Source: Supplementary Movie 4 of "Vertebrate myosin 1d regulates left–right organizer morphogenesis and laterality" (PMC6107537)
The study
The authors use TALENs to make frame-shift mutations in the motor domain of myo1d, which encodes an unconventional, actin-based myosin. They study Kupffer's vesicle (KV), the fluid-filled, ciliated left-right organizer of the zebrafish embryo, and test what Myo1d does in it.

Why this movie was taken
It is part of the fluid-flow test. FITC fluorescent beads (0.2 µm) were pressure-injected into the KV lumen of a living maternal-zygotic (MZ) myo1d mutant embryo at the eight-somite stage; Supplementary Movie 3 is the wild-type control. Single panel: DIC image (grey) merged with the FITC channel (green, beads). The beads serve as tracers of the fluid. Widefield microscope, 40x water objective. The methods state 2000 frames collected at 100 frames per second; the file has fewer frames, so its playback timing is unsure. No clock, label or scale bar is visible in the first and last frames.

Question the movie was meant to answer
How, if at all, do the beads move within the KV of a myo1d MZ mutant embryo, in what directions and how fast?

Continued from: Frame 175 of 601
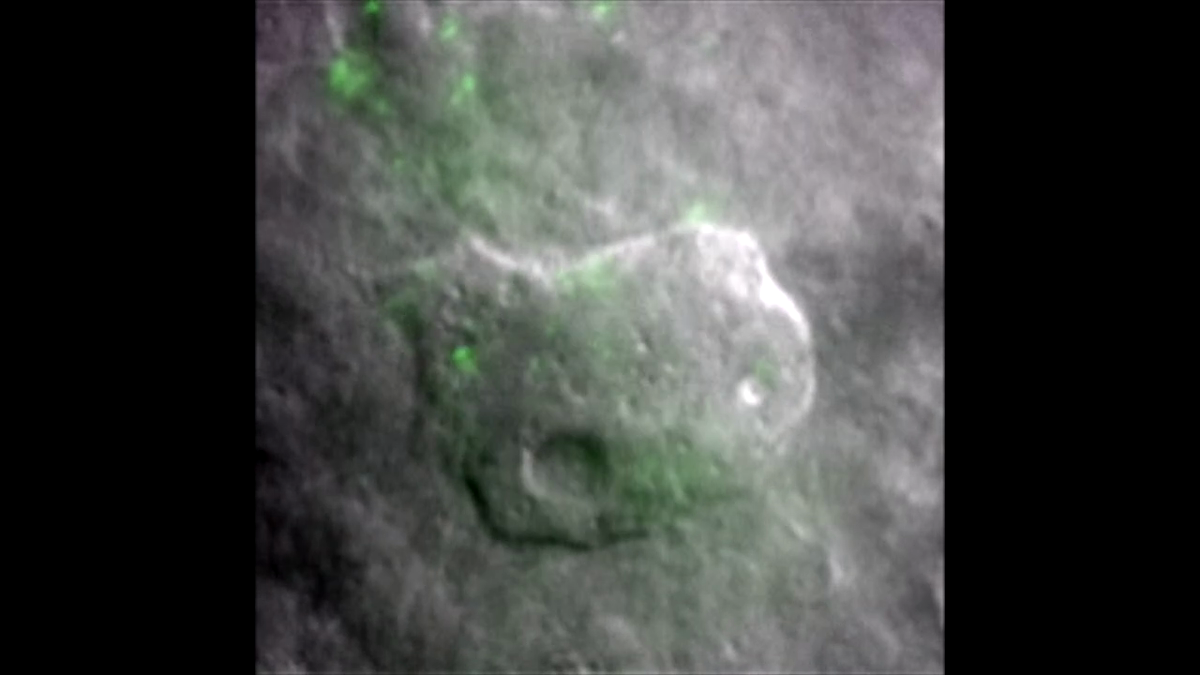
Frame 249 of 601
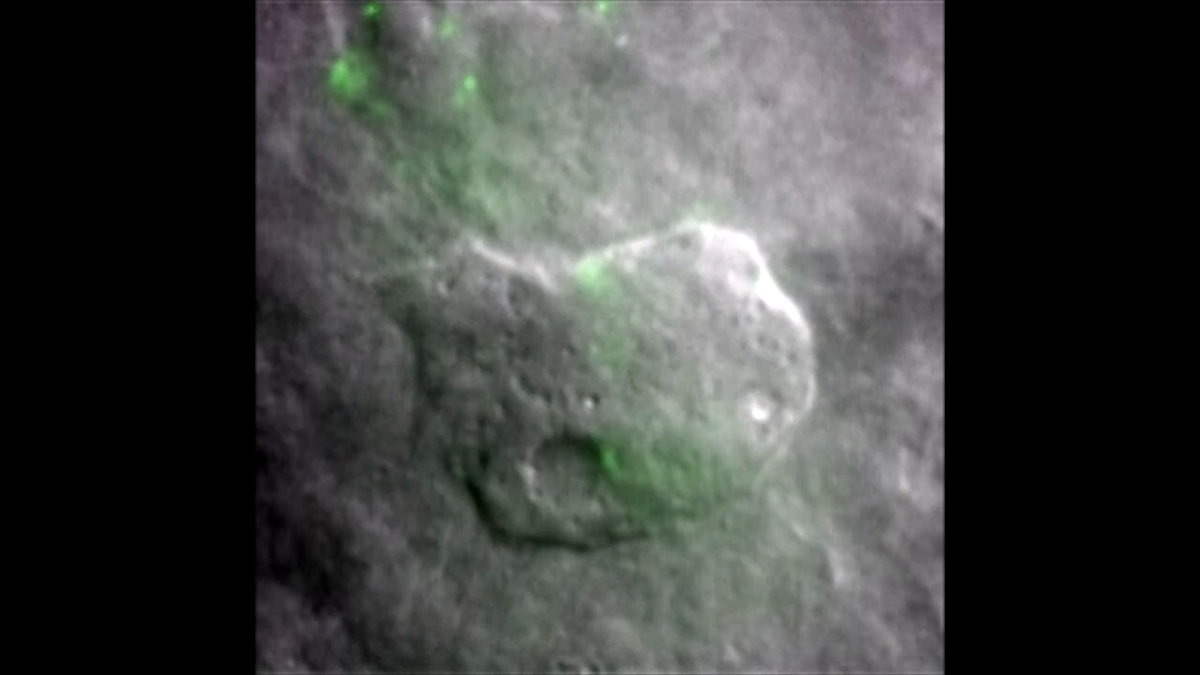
The mutant's vesicle drives a circulation that can apparently carry a tracer around most of the lumen. A bright FITC bead or cluster leaves the side wall opposite the pale body, rounds the notch, heads into the half of the lumen nearer the pale body and arrives beside the rounded profile. This repeats the route in my last note and nearly closes the loop, assuming the spots seen in succession are the same bead.

Steps are shortest at the notch and up to about three times longer on the far side. Drag from the indented wall or sparser ciliary drive there could explain this, although changing depth would also matter.

The bead passes within about one-fifth of the vesicle's width of the pale body, so that lobe is less isolated from the orbit than I suggested. Yet the pale body only makes about two more small turns in place, in the same sense as the main loop. A local eddy, a slack tether or both would confine it; firm wall contact would not let it keep turning. FITC haze stays by the notch and rounded profile while beads move through, probably from out-of-focus or trapped beads.

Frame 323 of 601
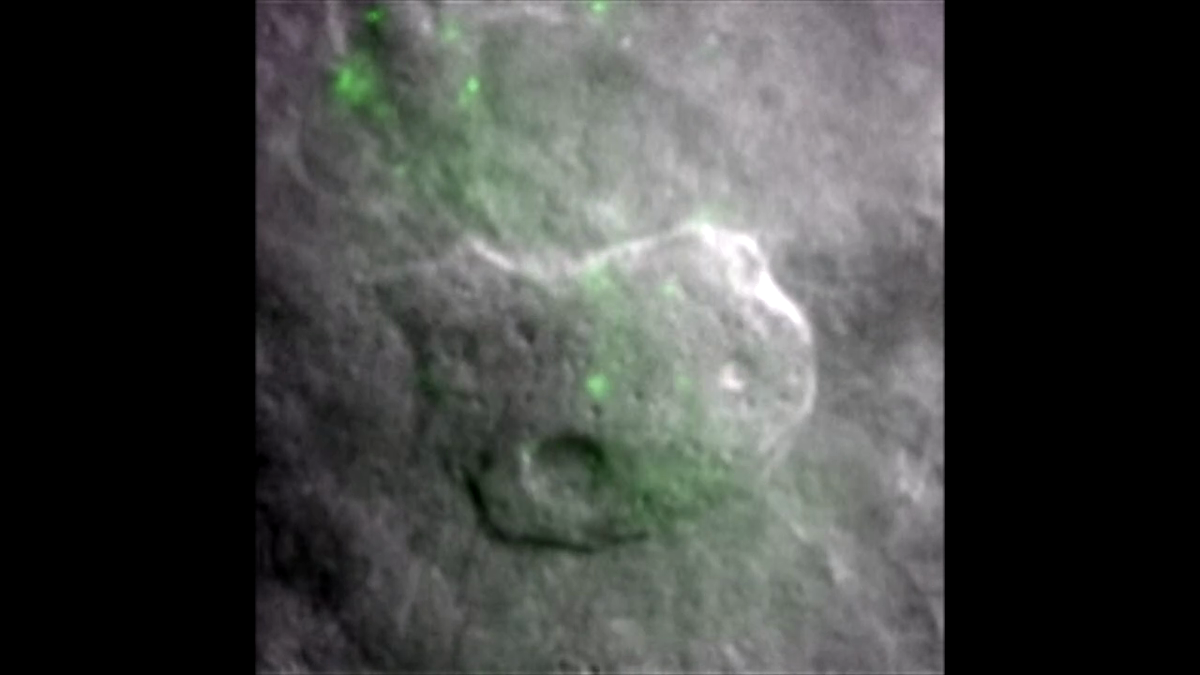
The mutant's circulation carries a bead past the rounded profile again: a FITC bead or cluster crosses from that profile's edge facing the pale body to its far edge within about eight frames, roughly one-fifth of the vesicle's width. It then turns toward the notch before reaching the side wall opposite, and blurs out by about frame 271. This extends the near-closed loop, assuming it is the same bead, and shows a tighter turn than the earlier wall-hugging path.

Flow is uneven elsewhere. A bright FITC cluster later comes into focus in mid-lumen and then barely moves over a similar interval. It may sit near the slow centre of the circulation, lie close to the roof or floor, or be moving in depth. Refractile specks in the middle seem to head notchward or toward the far side wall, which one flat orbit does not explain; flow may differ between depths.

The pale body leaves its small orbit and drifts inward and notchward, about one-tenth of the vesicle's width, then slows and stops turning. If a tether held it, the tether is long or has slipped; otherwise it has left the small eddy. Myo1d loss still leaves transport, but its normality needs the wild-type comparison.

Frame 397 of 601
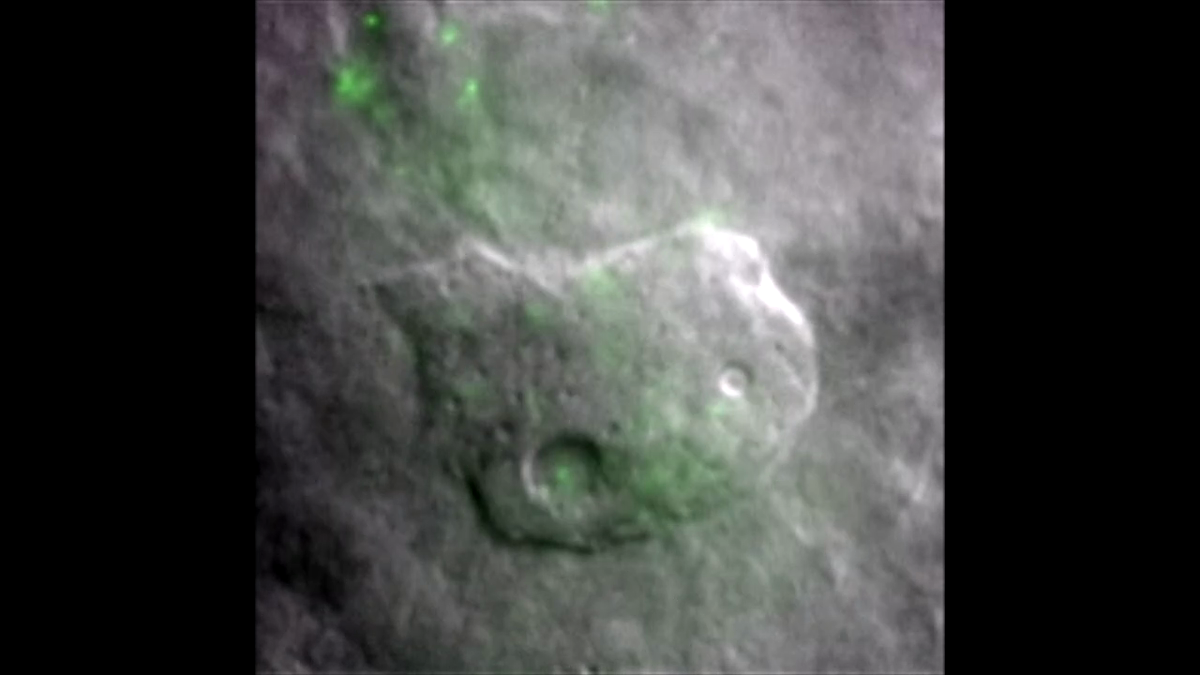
The mutant's cilia, presumably, still drive the same circulation. A FITC spot beyond the rounded profile moves toward the notch from about frame 329 and reaches it near frame 361, covering about one-third of the vesicle's width, if it is one bead. This is the return arm earlier beads used. A later pair of spots appears between the rounded profile and mid-lumen, but I cannot link each spot between frames.

The mid-lumen cluster is not stuck. It creeps toward the pale body, less than one-tenth of the vesicle's width over some three dozen frames, then blurs. Refractile granules turn around a point within about one-tenth of the vesicle's width of it, so a position near the circulation's slow centre fits well, while drag near the roof or floor would look similar. The wide speed range means one average would describe this flow poorly.

The pale body holds its new position and sharpens. Its DIC shading, like the rounded profile's, runs opposite to the lumen's, so both are probably optically denser than the fluid. That favours cells or droplets over watery pockets. FITC signal reappears over the rounded profile, supporting beads above or below it.

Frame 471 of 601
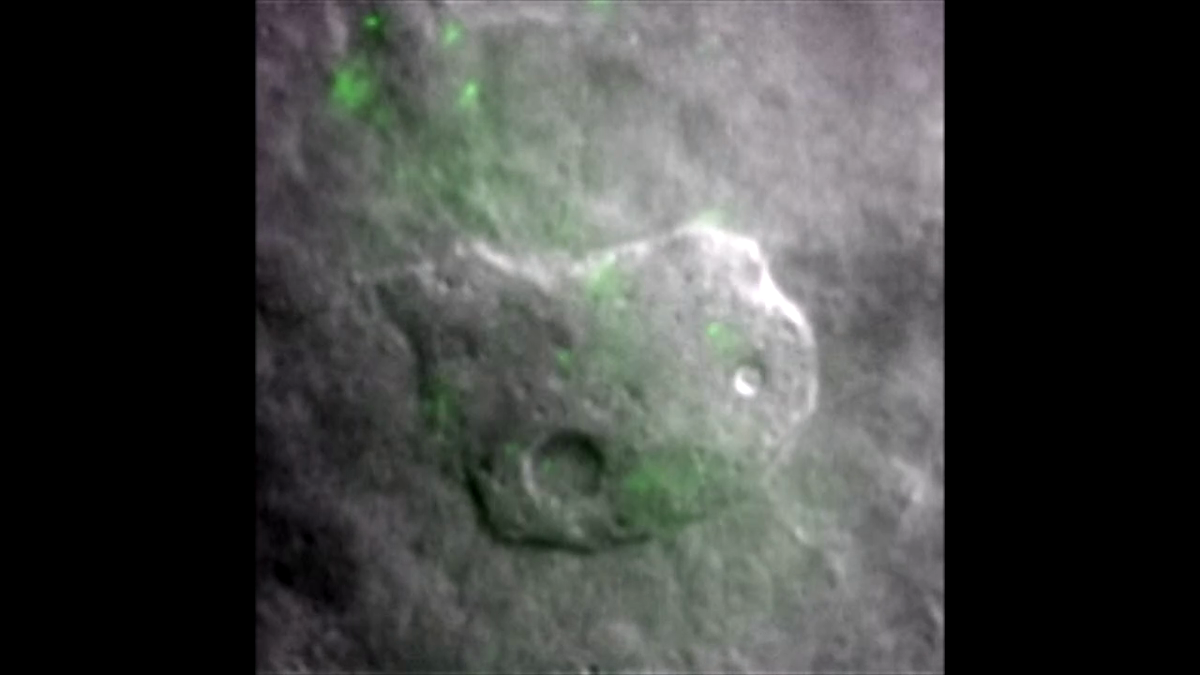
The mutant's lumen still circulates in the same sense. A FITC bead or cluster leaves the rounded profile's edge, reaches the side wall opposite the pale body and turns notchward along it, covering roughly one-eighth of the vesicle's width per dozen frames. A second spot crosses the rounded profile behind it, which again suggests fluid passing above or below that profile. These links assume that successive spots are the same beads.

Fluid also turns around the pale body. Near frames 439–447 a FITC spot beside it moves away from the notch along its wall side, then swings inward, which extends the main loop's sense into that lobe.

Mid-lumen FITC spots appear progressively nearer the notch, about one-sixth of the vesicle's width in some three dozen frames. If they are one moving group, they run along the return arm's inner edge; granules still turn around a point in mid-lumen beside the rounded profile, so the circulation's centre has not visibly moved.

The pale body edges only slightly toward its nearby wall while beads pass it, so size, drag or a tether probably holds it back. Directed transport thus persists without Myo1d, but its strength relative to wild type remains unmeasured here.

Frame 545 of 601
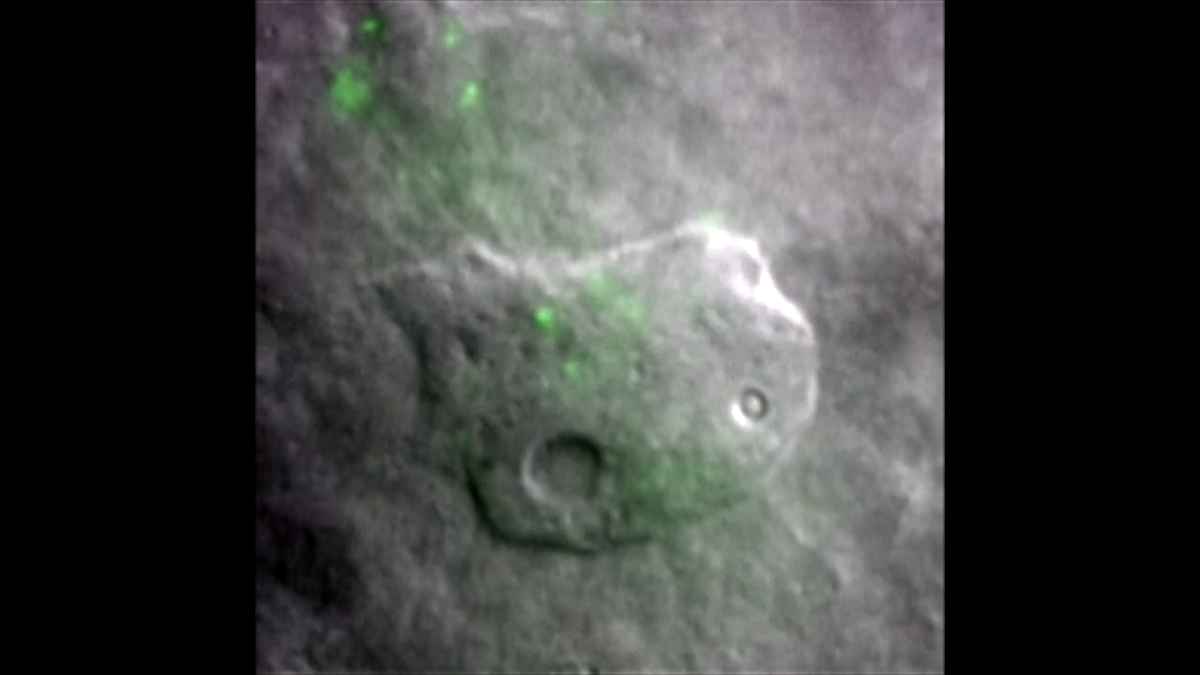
The mutant's fluid keeps circulating along the same route. A FITC spot beside the pale body moves to the rounded profile, over it and on to its far side, then turns notchward, roughly four-fifths of a vesicle width in about forty frames if it is one bead. New spots follow behind, so the route is being reused, although I cannot match every bead. Near the end a bright spot climbs from mid-lumen by the rounded profile to beside the notch, about one-fifth of the vesicle's width in a dozen frames, as the return arm would carry it.

The pale body moves after all. It slides away from the notch by about one-tenth of the vesicle's width, turns inward, then swings back toward its wall, while its refractile outline shrinks and later becomes a ring. It is therefore probably also changing depth. A local eddy fits this small, curving excursion; my earlier idea that something holds it back now needs at least a slack tether. The wall stays still, which favours cilia over contraction as the driver.

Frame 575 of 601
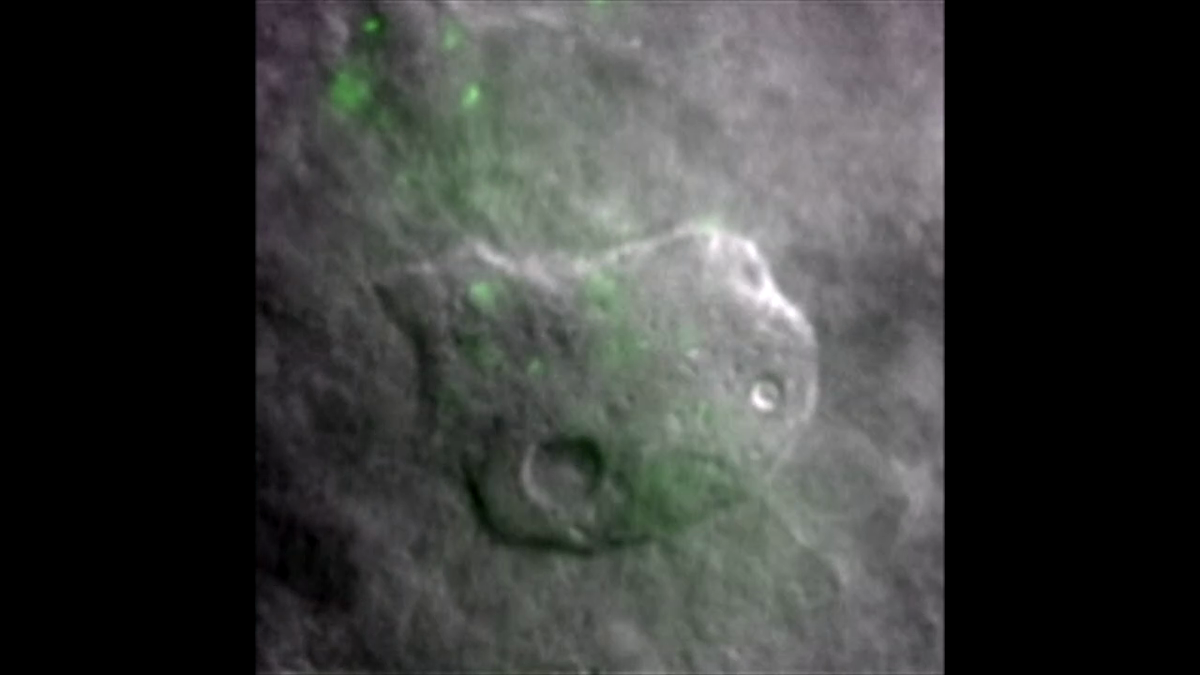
Fluid in the mutant's lumen completes more of its main turn, but it also feeds a side stream. FITC spots appear successively from the notch side down the half nearer the pale body, inward to the rounded profile and back toward mid-lumen, while others climb the side wall opposite the pale body toward the notch. If each series is one bead, the first covers about one-eighth of the vesicle's width per five frames at its fastest, quicker than I estimated in some earlier intervals.

The bright bead beside the notch does not join this loop. It reaches the wall, turns into the lobe farther from the pale body, then nearly stalls before moving again. The first bead took the same turn-off before frame 80, so this outward stream along the notched wall recurs. Notchward flow probably splits there, with a slow counter-eddy possible in that lobe; flow at another depth is also possible. The pale body slides back toward its wall by about one-fifteenth of the vesicle's width. Circulation thus persists without Myo1d, with geometry or ciliary placement possibly fragmenting it.

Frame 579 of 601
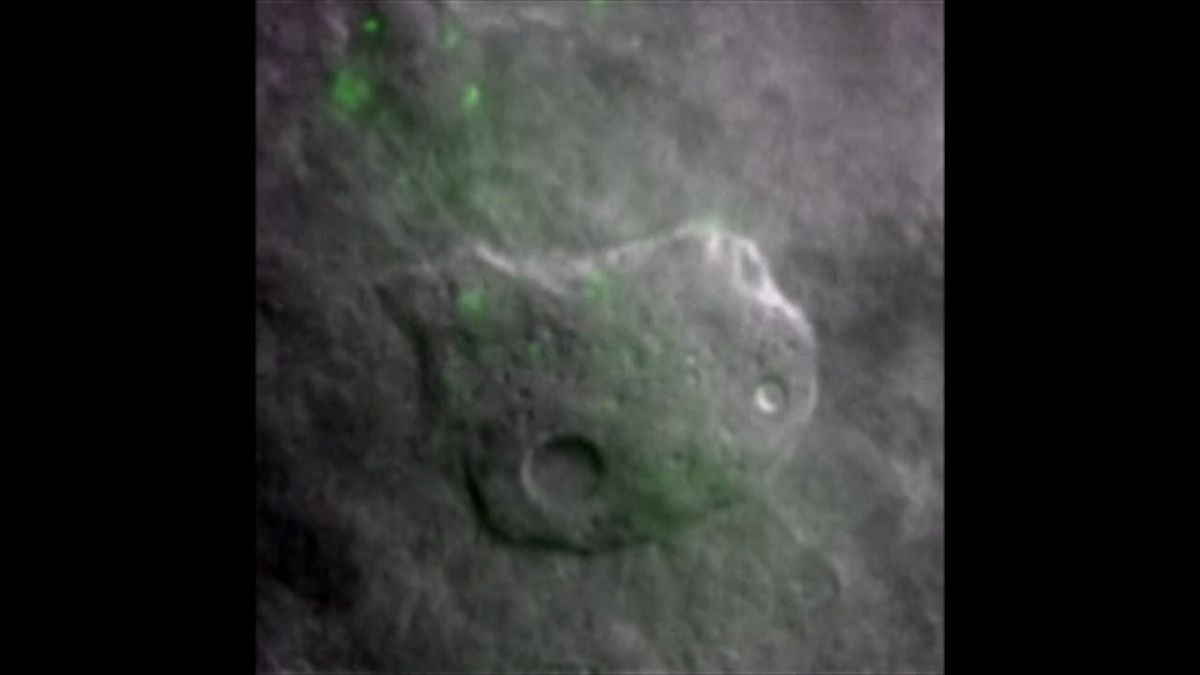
The lobe farther from the pale body keeps its own slow flow, which modestly strengthens the case for a counter-eddy there. The FITC bead or cluster that stalled is moving again: it leaves the notch side and the wall above it, heading toward the opposite side wall, about one-thirtieth of the vesicle's width in four frames. A smaller FITC spot nearer mid-lumen shifts notchward by a similar amount, if it is the same bead after its brief dimming. Outward flow at the lobe's edge and notchward flow on its inner side would turn opposite to the main loop.

Beads seen earlier climbing that side wall do not fit such an eddy in one plane, so flow may differ with depth, and two short tracks cannot decide.

FITC haze beside the notch barely shifts, suggesting beads trapped or in slow fluid near the wall. The pale body edges only slightly toward its wall.

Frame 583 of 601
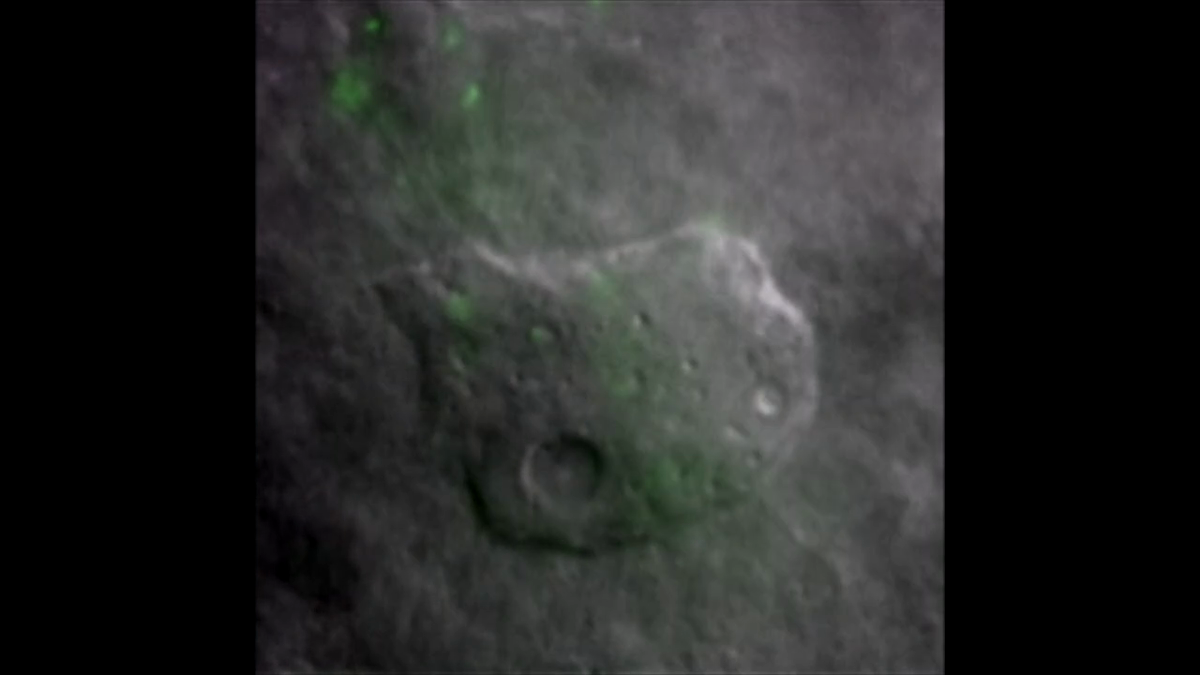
Two neighbouring tracers now move in opposing directions in the mutant's lumen. Of two refractile specks in focus in mid-lumen, the one nearer the lumen's middle shifts toward the notch, while the one nearer the pale body shifts slightly away from it, each by only about one-fiftieth to one-thirtieth of the vesicle's width. Fluid turning around a slow centre between them would produce this, but the granules seen so far turn around a point nearer the rounded profile. The two specks therefore more likely lie at different depths, or in a smaller eddy beside the main one.

In the far lobe, the FITC bead or cluster keeps moving toward its side wall, and the smaller spot keeps going notchward, now at the edge of a refractile granule to which a bead may be stuck. Both earlier headings persist, so the counter-eddy becomes a little more credible.

The pale body barely moves, and the haze near the rounded profile stays put. Myo1d loss still leaves organised, uneven transport.

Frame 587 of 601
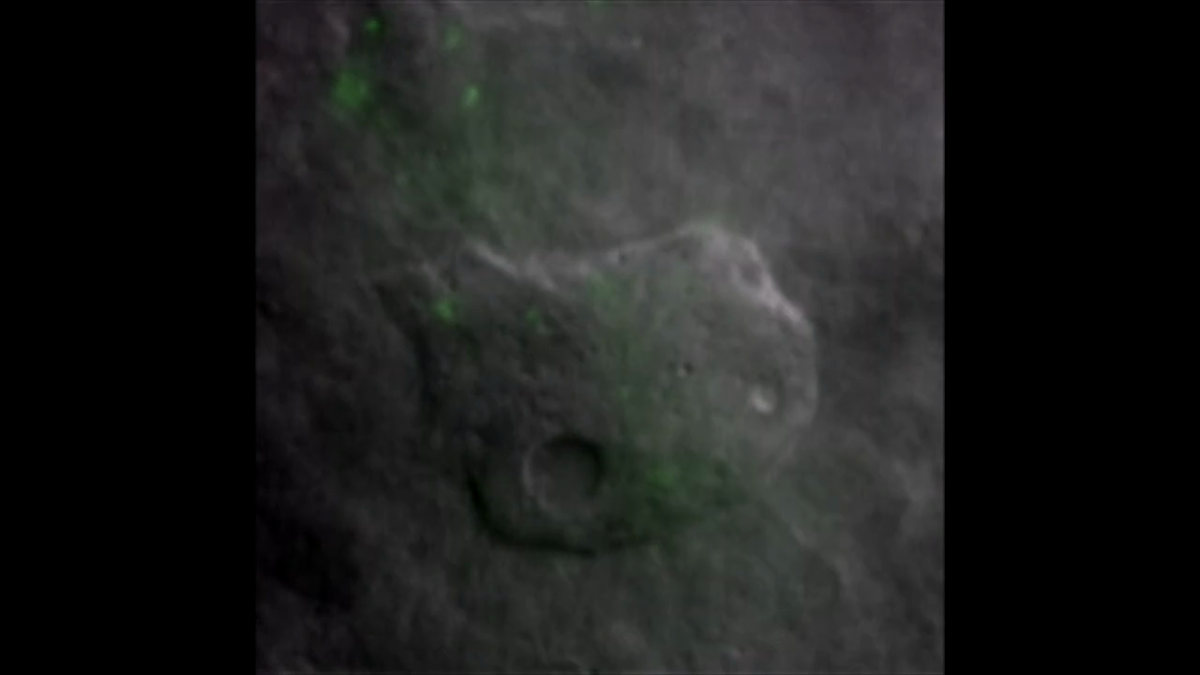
Neighbouring fluid in the mutant's lumen keeps moving in different directions on the side toward the pale body, so a small eddy or layers at different depths are both still possible there. The refractile speck nearer mid-lumen moves notchward by about one-twentieth of the vesicle's width in one frame, then fades; a similar speck by the notched wall three frames later may be the same one. Its neighbour nearer the pale body creeps only slightly away from the notch.

In the far lobe, the FITC bead or cluster continues toward its side wall, while the smaller spot heads notchward and leans the same way. That fits flow turning outward below the wall, as a counter-eddy would require, but nothing has returned down the outer side. The granule at the smaller spot's edge is no longer resolved, so my suggestion of a bead stuck to it remains untested.

The pale body drifts slightly inward. The FITC haze weakens as the whole field dims, so this is not evidence of bead loss.

